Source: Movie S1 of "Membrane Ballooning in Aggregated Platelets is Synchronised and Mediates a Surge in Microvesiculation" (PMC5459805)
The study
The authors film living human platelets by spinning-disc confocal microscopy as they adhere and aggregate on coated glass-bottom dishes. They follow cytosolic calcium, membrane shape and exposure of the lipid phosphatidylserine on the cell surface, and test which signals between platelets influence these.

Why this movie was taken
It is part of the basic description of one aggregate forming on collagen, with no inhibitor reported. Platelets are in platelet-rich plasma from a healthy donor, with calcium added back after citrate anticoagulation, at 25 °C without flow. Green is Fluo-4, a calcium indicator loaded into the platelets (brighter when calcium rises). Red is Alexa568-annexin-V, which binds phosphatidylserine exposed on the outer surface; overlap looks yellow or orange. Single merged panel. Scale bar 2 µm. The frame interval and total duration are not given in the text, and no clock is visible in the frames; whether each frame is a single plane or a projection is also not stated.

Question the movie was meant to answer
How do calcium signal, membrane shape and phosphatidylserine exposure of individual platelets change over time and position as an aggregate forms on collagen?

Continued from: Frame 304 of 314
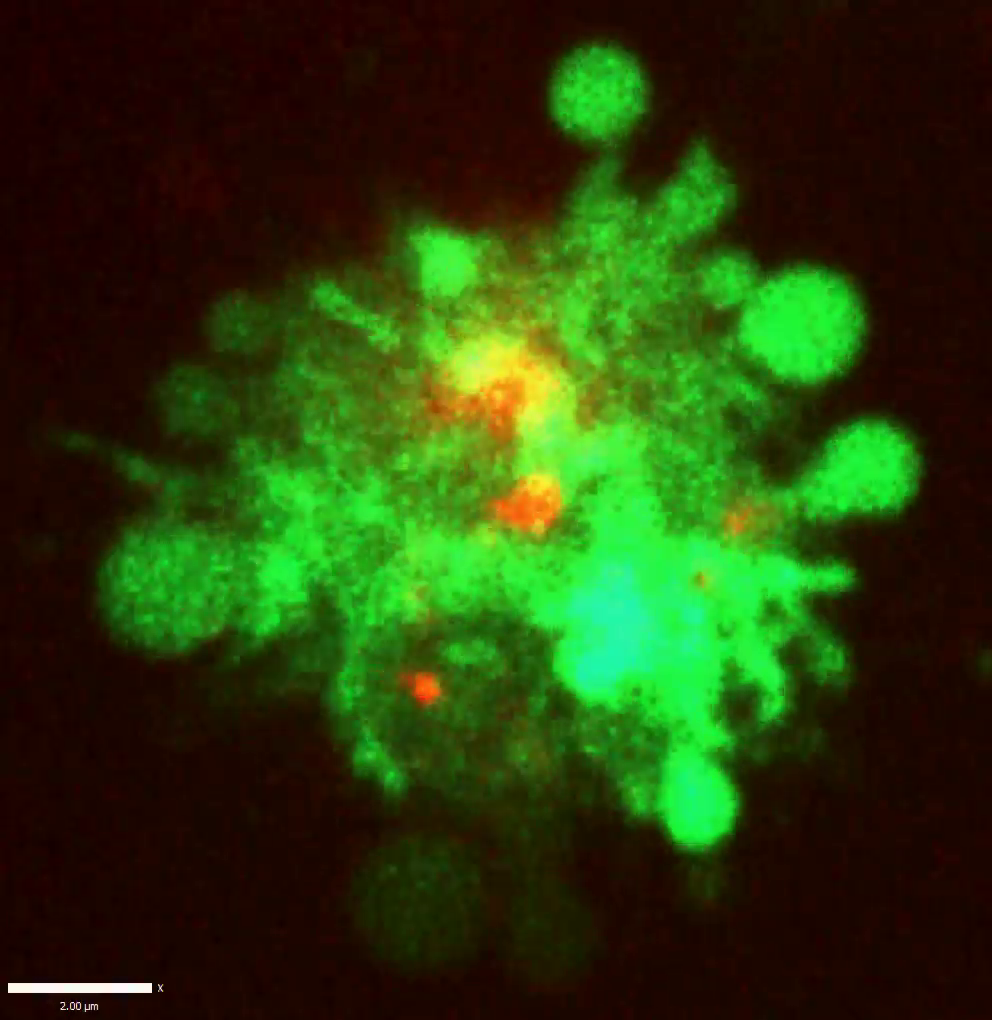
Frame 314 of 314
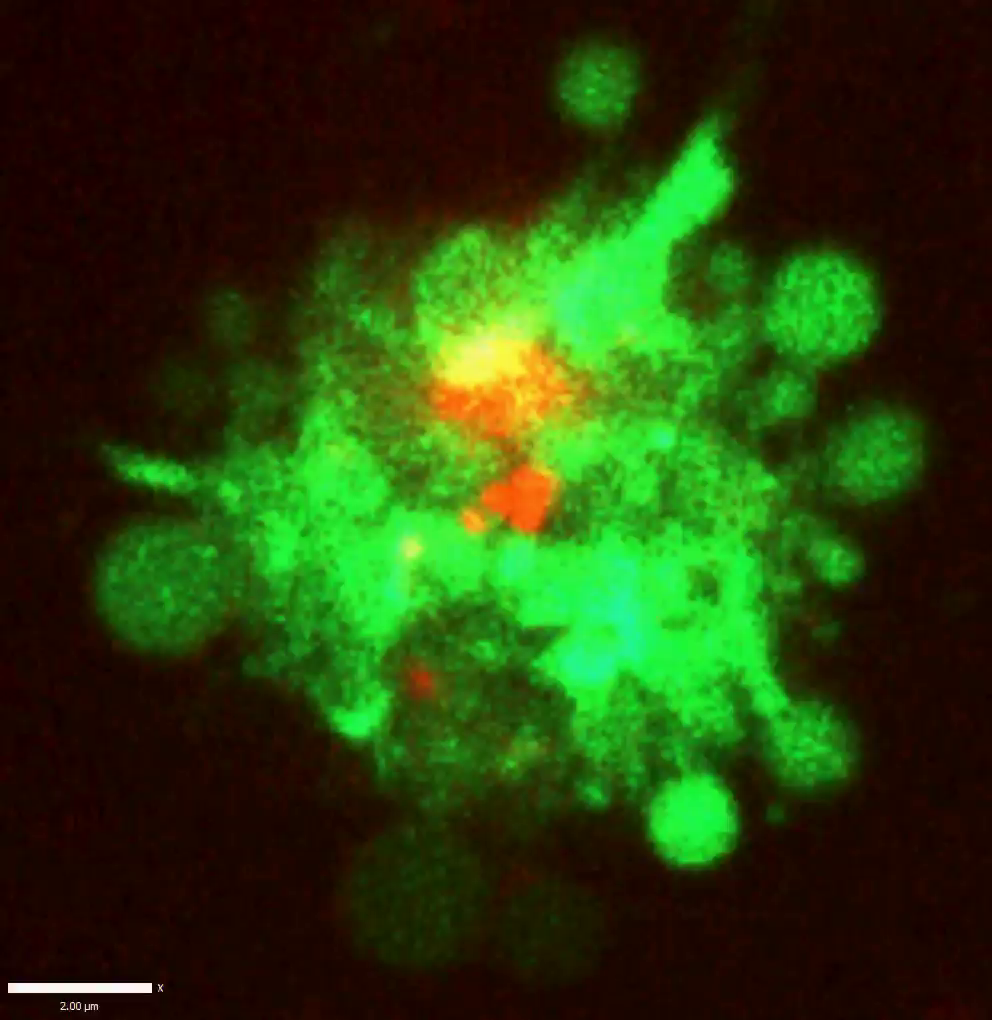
The balloons persist to the end of the movie, so the swelling is not a brief protrusion. The left, lower and top spheres hold their size, while a process beside the saturated core rounds into a small sphere at its tip, another sign that balloons grow from existing extensions. The balloon below the core behaves differently: it narrows from about 1.1 to 0.75 µm as the core draws away from it on a thinning neck, then looks round and about 1.2 µm wide at the end, through regrowth or a change of plane. The core's Fluo-4-saturated area keeps shrinking, consistent with falling calcium, though bleaching could add.

In the last frame the top platelet is strongly Fluo-4-positive along a thick process and the left side brightens, while several balloons dim. The right-edge annexin-V sphere also vanishes, the lower-core spot fades and the upper-junction patch strengthens. This repeats the pattern seen earlier, so the plane has probably moved up toward the exposing platelet. The lower-right core does not regain its saturation, so its dimming was probably not just focus. The newly visible lower-right balloon could have been out of plane.

The balloons still lack surface annexin-V and the saturated core is mostly unlabelled; phosphatidylserine exposure remains confined to the upper junction and small bodies. Neither high calcium nor swelling alone predicts it here.

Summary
Collagen turns resting platelets into adherent, secreting, calcium-signalling cells; in other work, GPVI starts this, and ADP and thromboxane recruit neighbours. Here one activated founder (frame 1) gained neighbours that raised Fluo-4 and joined it, forming a cluster by frame 41. Some, like the right neighbour, fired trains of separate spikes while changing shape (26–41), probably through store release and pump-driven refilling, while core regions held calcium high for longer. Most of the aggregate rose together at frame 43 and again near frame 100, and each time split again. Sustained calcium later settled in the lower-right core (clearest from frame 165) as the lower-left core fell. Filopodia and thicker processes kept remodelling.

In focus, annexin-V marked only small bodies until a patch at the upper junction sharpened around frame 165. Yet a broad annexin-V haze grew over the upper aggregate from about frames 50–90, so an exposing platelet probably lay above the imaged layer long before. It was seen sharply as a 2 µm dome at frames 248–249, when the plane rose. Between frames 264 and 304, edge platelets and existing extensions swelled into smooth balloons, which persisted without detectable annexin-V to frame 314.

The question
The movie answers this partly. Calcium is clearest: it rises during recruitment (frames 1–41), then cycles in many platelets (26–245), while the lower-right core holds it high (165–264) and declines late (290–314). Shape changes from filopodia to late rim ballooning (by 304). Phosphatidylserine exposure in focus stays mostly punctate, with one broad, platelet-sized body over the upper junction (248–249, 262, 314). The saturated core and balloons lack broad labelling, so neither calcium nor swelling predicts exposure by position. The plane jumps repeatedly between a glass-side layer and higher ones (for example at frames 46, 93, 101, 194, 248, 263 and 314), as shown by a stationary annexin-V sphere that comes and goes, and annexin-V detection changes at frame 256. With unknown frame timing, Fluo-4 saturation and merged boundaries, these prevent single-platelet timing of exposure, and one aggregate cannot establish a rule.

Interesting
1. The lower-right core stays saturated with Fluo-4 yet largely lacks annexin-V, while a platelet lying above exposes phosphatidylserine early. Exposure may need another signal, such as mitochondrial permeability transition (in other work, cyclophilin D-dependent pore opening mediates procoagulant platelet formation [PMC10139176]), or annexin-V may not reach packed membrane. The mismatch is fairly certain, its cause is not. Test with low-affinity calcium dyes, mitochondrial potential dyes and a smaller phosphatidylserine probe, in z-stacks.

2. Balloons grow from existing extensions in close succession, without detectable annexin-V. In other work, sodium, chloride and water entry drive ballooning, which provides surface for phosphatidylserine exposure [PMC6012506]; here swelling may begin before exposure, or independently of it. Growth from extensions is fairly certain in several cases, but later exposure could have been missed. Test with longer volumetric imaging, a membrane dye, and blockers of chloride or water entry.

3. Calcium spikes sometimes align across the aggregate (frames 43 and 99–100), then drift apart. Secreted agonists may briefly synchronise platelets with separate refilling cycles. I am fairly sure of the first alignment, less so of the second because the plane was moving, and unsure of the coupling. Test by fast volumetric calcium imaging with apyrase, P2Y1 or P2Y12 blockers, or aspirin, comparing spike timing between neighbours.

